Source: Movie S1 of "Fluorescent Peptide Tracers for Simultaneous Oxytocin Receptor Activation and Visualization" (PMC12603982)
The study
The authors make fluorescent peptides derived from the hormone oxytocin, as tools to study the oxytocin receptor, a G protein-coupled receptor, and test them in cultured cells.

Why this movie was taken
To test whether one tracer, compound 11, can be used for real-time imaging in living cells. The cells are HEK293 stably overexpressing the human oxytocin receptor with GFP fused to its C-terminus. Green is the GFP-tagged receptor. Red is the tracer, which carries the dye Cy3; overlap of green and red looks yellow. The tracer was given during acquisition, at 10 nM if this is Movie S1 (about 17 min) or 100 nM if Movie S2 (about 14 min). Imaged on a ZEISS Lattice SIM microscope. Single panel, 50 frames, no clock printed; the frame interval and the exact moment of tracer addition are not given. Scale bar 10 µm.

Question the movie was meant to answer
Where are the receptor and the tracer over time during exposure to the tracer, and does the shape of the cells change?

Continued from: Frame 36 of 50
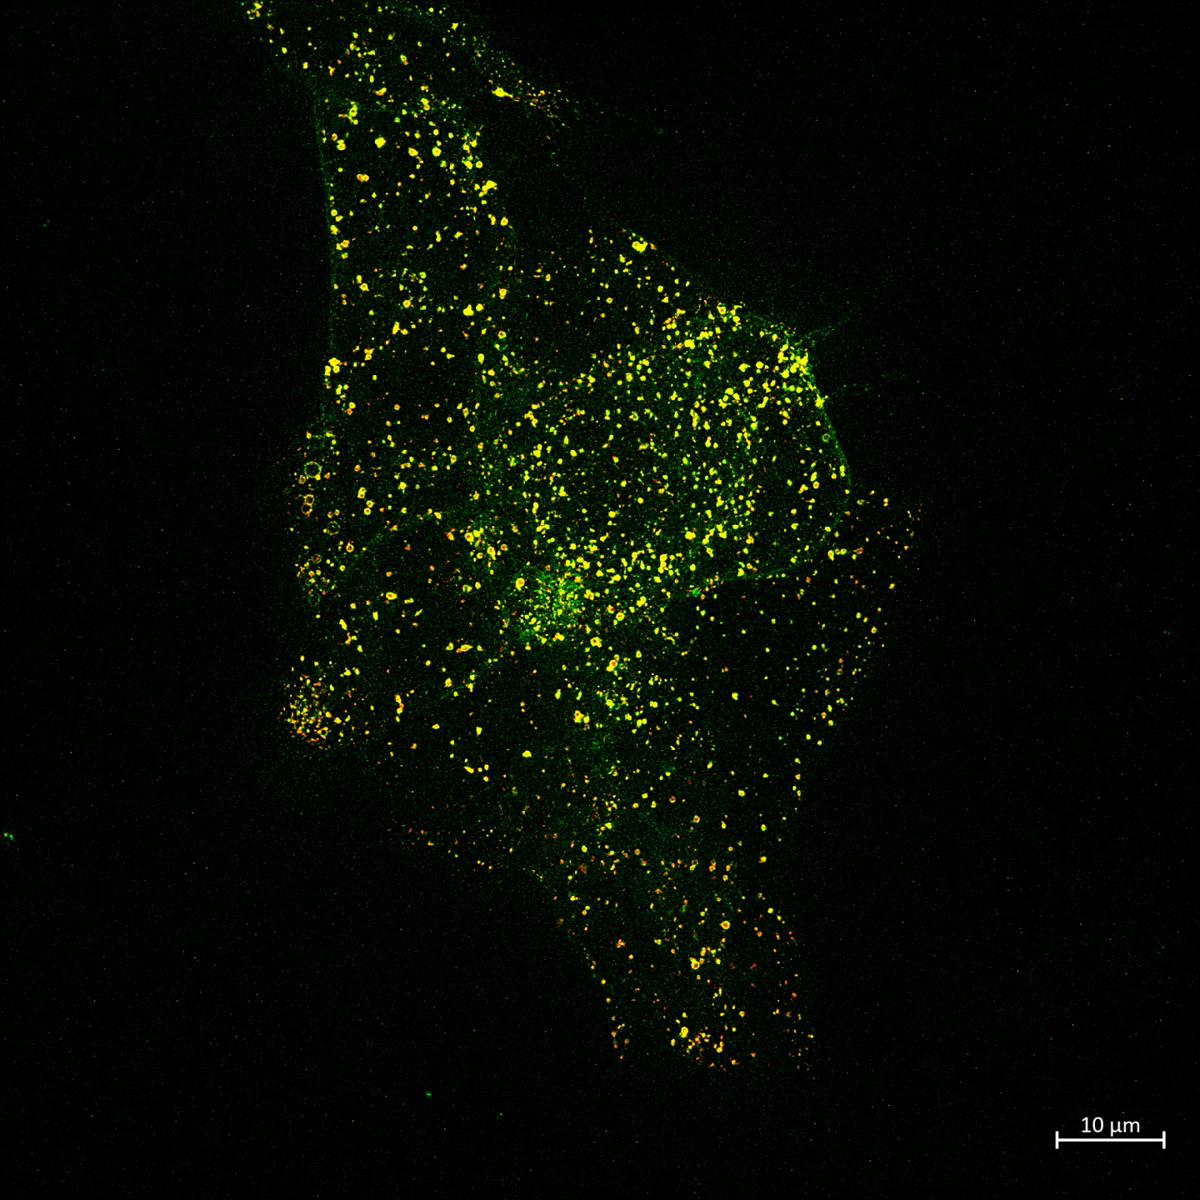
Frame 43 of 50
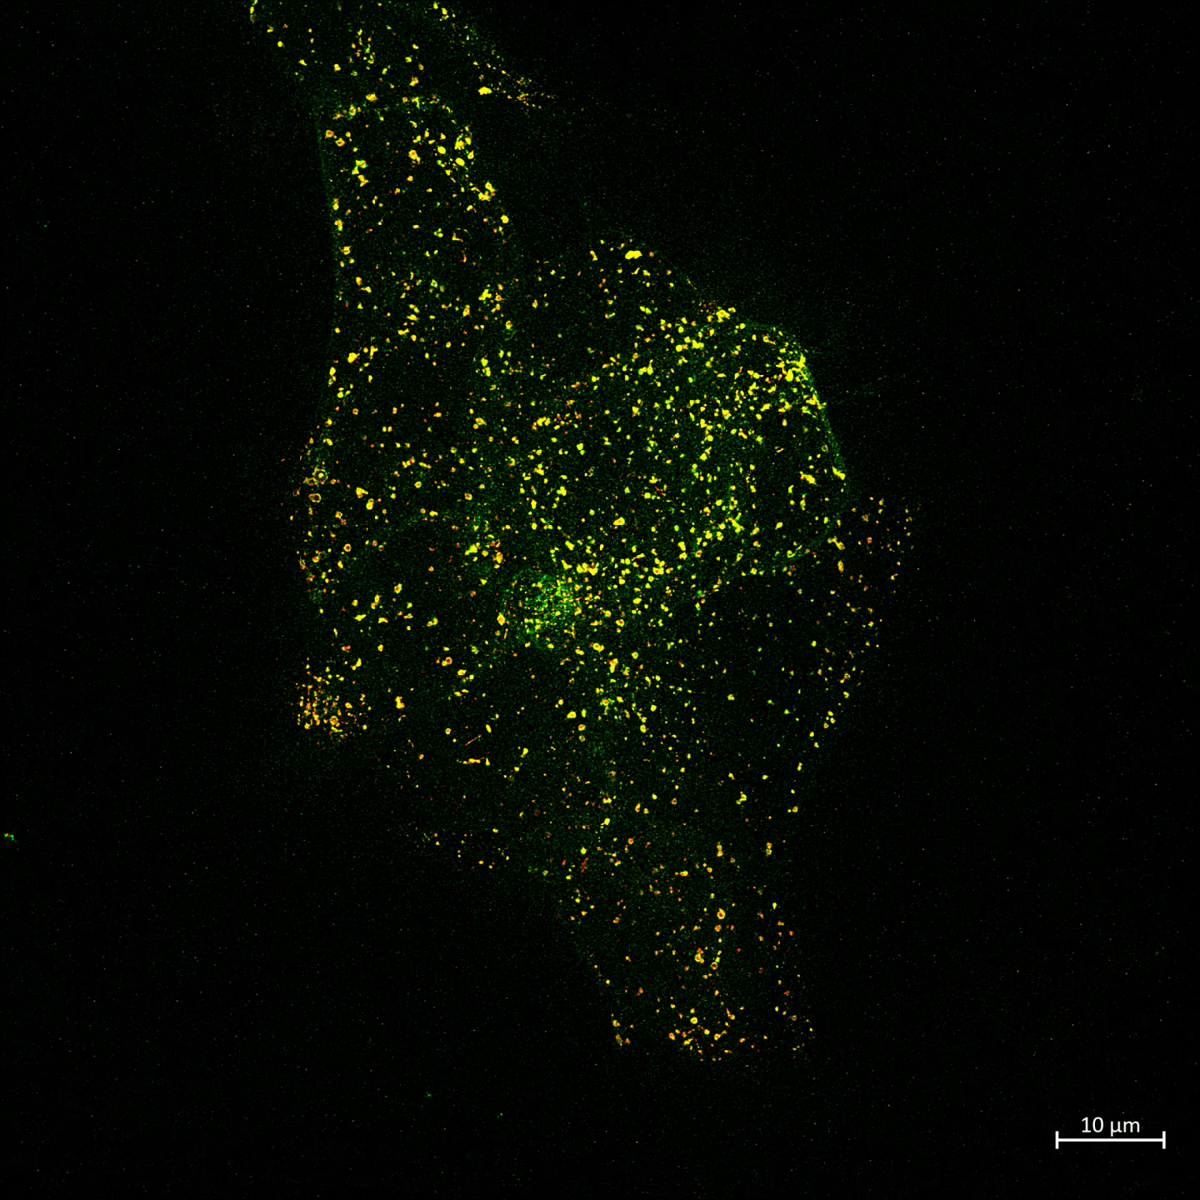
The cells hold the plateau in receptor and tracer trafficking, while the balance of the two labels keeps shifting toward Cy3. More endosomes in the left-hand cells and the lowest cell now look Cy3-rich, although most still carry some GFP, so this is a gradual loss of GFP signal relative to tracer rather than a clean separation. Both labels are fading, GFP faster. The central cell's bodies shift least, and the flat cell just beneath it also shifts little although it is dim, so a bright receptor pool hiding the loss is not a full explanation. Uniform bleaching should lower the ratio alike in every cell, which leaves room for cell-to-cell differences in sorting, but brightness clipping in the display prevents a firm reading.

Along the left margin the large rings come apart: one breaks up between frames 38 and 42, while the largest dims, narrows and comes to overlie a small dual-labelled body. Smaller rings with clear Cy3 remain. GFP at the central cell's lower contact nearly disappears, yet the knot beneath it persists. The endosomes remain dispersed.

Contraction has not stopped. The lower-left tip moves in about another 1 µm and the lowest margin nearly as much. The last right-hand protrusions are almost lost from view. The cells remain joined and have not rounded up.

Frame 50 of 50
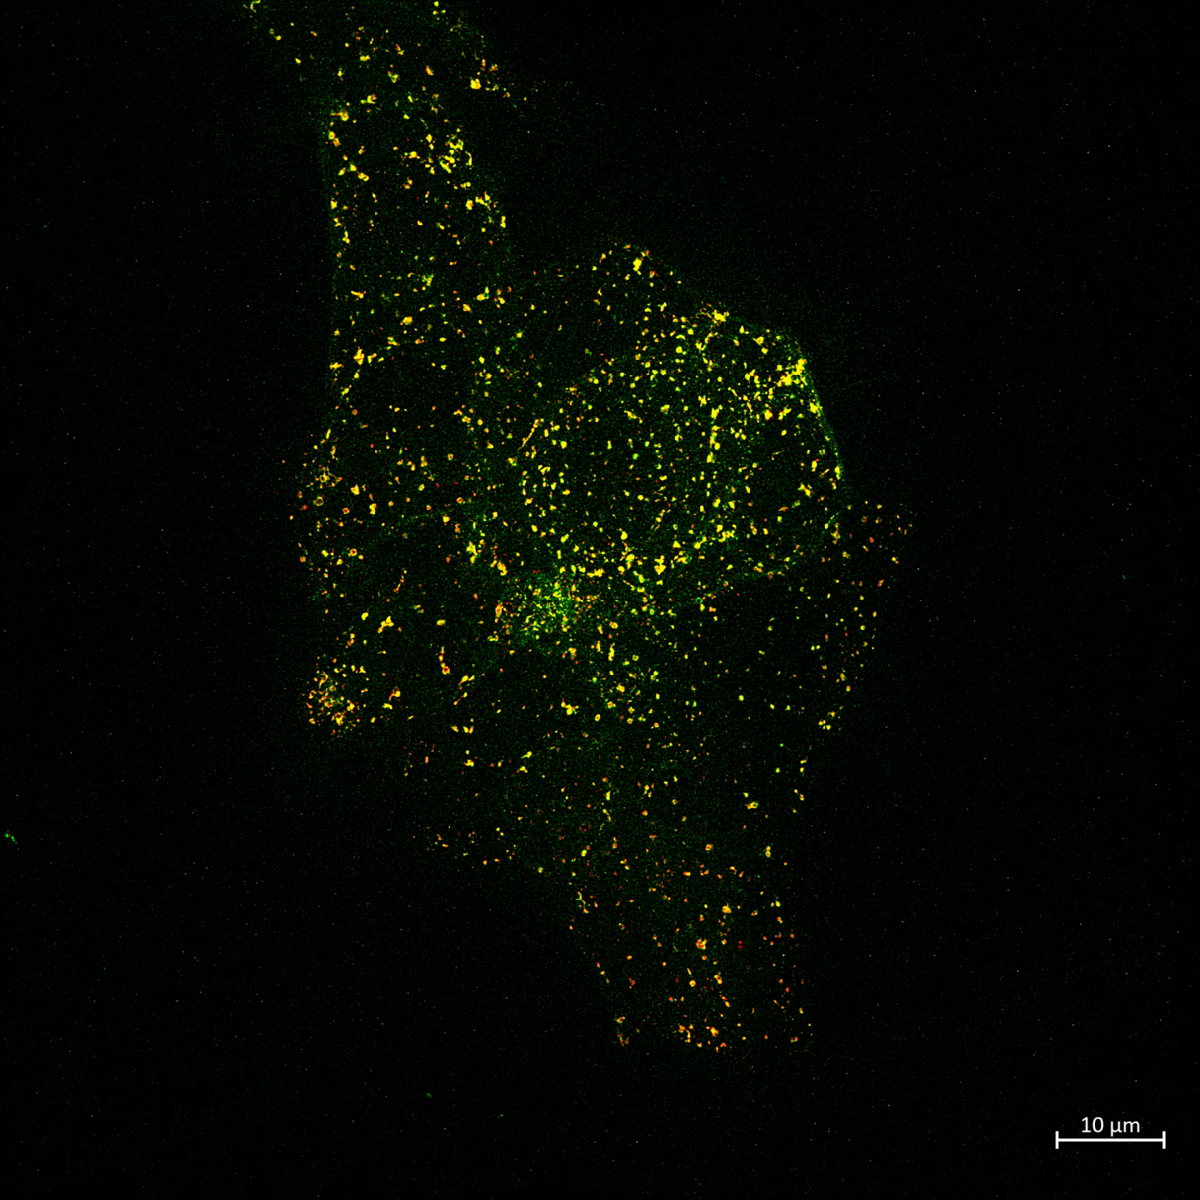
The cells end the recording with receptor and tracer still together in endosomes dispersed through the cytoplasm, while both signals decline. The bodies thin out slightly across the island. Most keep the same compact outline, and clearly elongated ones stay a minority, but a dual-labelled streak about 5 µm long holds its place in the central cell over the last three frames. Its persistence argues against one vesicle smeared by moving during SIM acquisition. It may be a tubule of a sorting endosome or a row of endosomes along a microtubule.

The drift toward Cy3 continues, most strongly in the lowest and left-hand cells, while the central cell shifts only a little. Bleaching and receptor sorting therefore remain unresolved, and most bodies still carry both labels.

Some receptor persists at the central cell's outer edge, faintly along its lower contact, and in the knot beneath it. Contraction continues to the end. Since frame 1 the lower-left tip has moved nearly 6 µm inward and the right-hand corner and lowest margin each 4 to 5 µm, from several sides of the island at once. Its tracked outline encloses roughly 10% less area. Overall, the cells moved much of their visible receptor from surface to endosomes with the tracer and pulled in their margins, but they stayed joined and did not round up or detach.

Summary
Oxytocin receptor and its Cy3 tracer move together from the cell surface into endosomes while the cell island contracts. In other work, oxytocin-bound receptor recruits β-arrestin, although the oxytocin analogue carbetocin internalizes it without β-arrestin (PMC5021139); this movie does not test the route. Times are estimates from total length (about 14–17 min). At frame 1, GFP marks borders and protrusions, but small puncta already carry both labels, so binding probably began earlier. By frame 15 (about 4–5 min), tracer signal has peaked and dual-labelled bodies hold about 40% of the GFP, many with both labels on a rim. By frame 29 (8–10 min) the bodies are fewer and larger, probably by fusion, and their GFP share levels off near 44%. From frame 36 (10–12 min) trafficking is on a plateau: endosomes grow sparser, stay dispersed, and both labels fade, GFP faster. Cell margins draw in throughout. Bleaching is strong, since cell-free GFP fragments lose over half their signal by frame 15.

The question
Receptor and tracer location is answered clearly in outline. Receptor starts largely at the surface (frame 1), moves into endosomes with tracer (frames 8–15), and remains there with it to the end (frames 29–50). Some GFP persists at the central cell's edge and in the knot beneath it. The movie lacks a clean pre-tracer frame, a tracer-free or antagonist control and endosome markers, so binding onset, receptor dependence and compartment identity stay open. Cell shape does change. By frame 50 the lower-left tip has moved nearly 6 µm inward and the right-hand corner and lowest margin 4–5 µm, while fragments on the coverslip stay fixed. The tracked outline loses about 10% of its area. The cells stay joined and do not round up. Contraction fits Gq/11 signalling: in other work Gq-coupled receptors activate RhoA through p63RhoGEF (PMC5105084), and RhoA–ROCK signalling rounds HEK293 cells carrying another receptor, GPR55 (PMC9504244). Nothing here reports Rho or calcium, and light stress is not excluded. A tracer-free control and a ROCK or Gq inhibitor would test it.

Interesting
First, endosomes turn Cy3-rich at different rates: strongly in the lowest and left-hand cells, little in the central cell and the flat cell beneath it (frames 15–50). Uniform bleaching should act alike everywhere, so receptor sorting may differ between cells, but display clipping limits this. Bleach-corrected ratios, a different receptor tag and a Rab4/Rab11/Rab7 panel would help.

Second, GFP-rich rings 1–1.6 µm across form inside the left margin from about frame 15, after loops there fold back. They persist for many frames, gain Cy3 on their rims, then break up or narrow by about frame 42. They may be macropinosomes meeting tracer-bearing endosomes; confidence is low. Fluid-phase dextran and a macropinocytosis inhibitor would test this.

Third, protrusions are rich in receptor but show little Cy3 at frame 1. Dual-labelled puncta then gather at the base of the lower-left tuft (frame 15). At the right, long filaments keep their tips fixed while the cell edge retreats, so fading and true retraction both occur. Adding tracer after baseline imaging, with a membrane dye, would separate them.

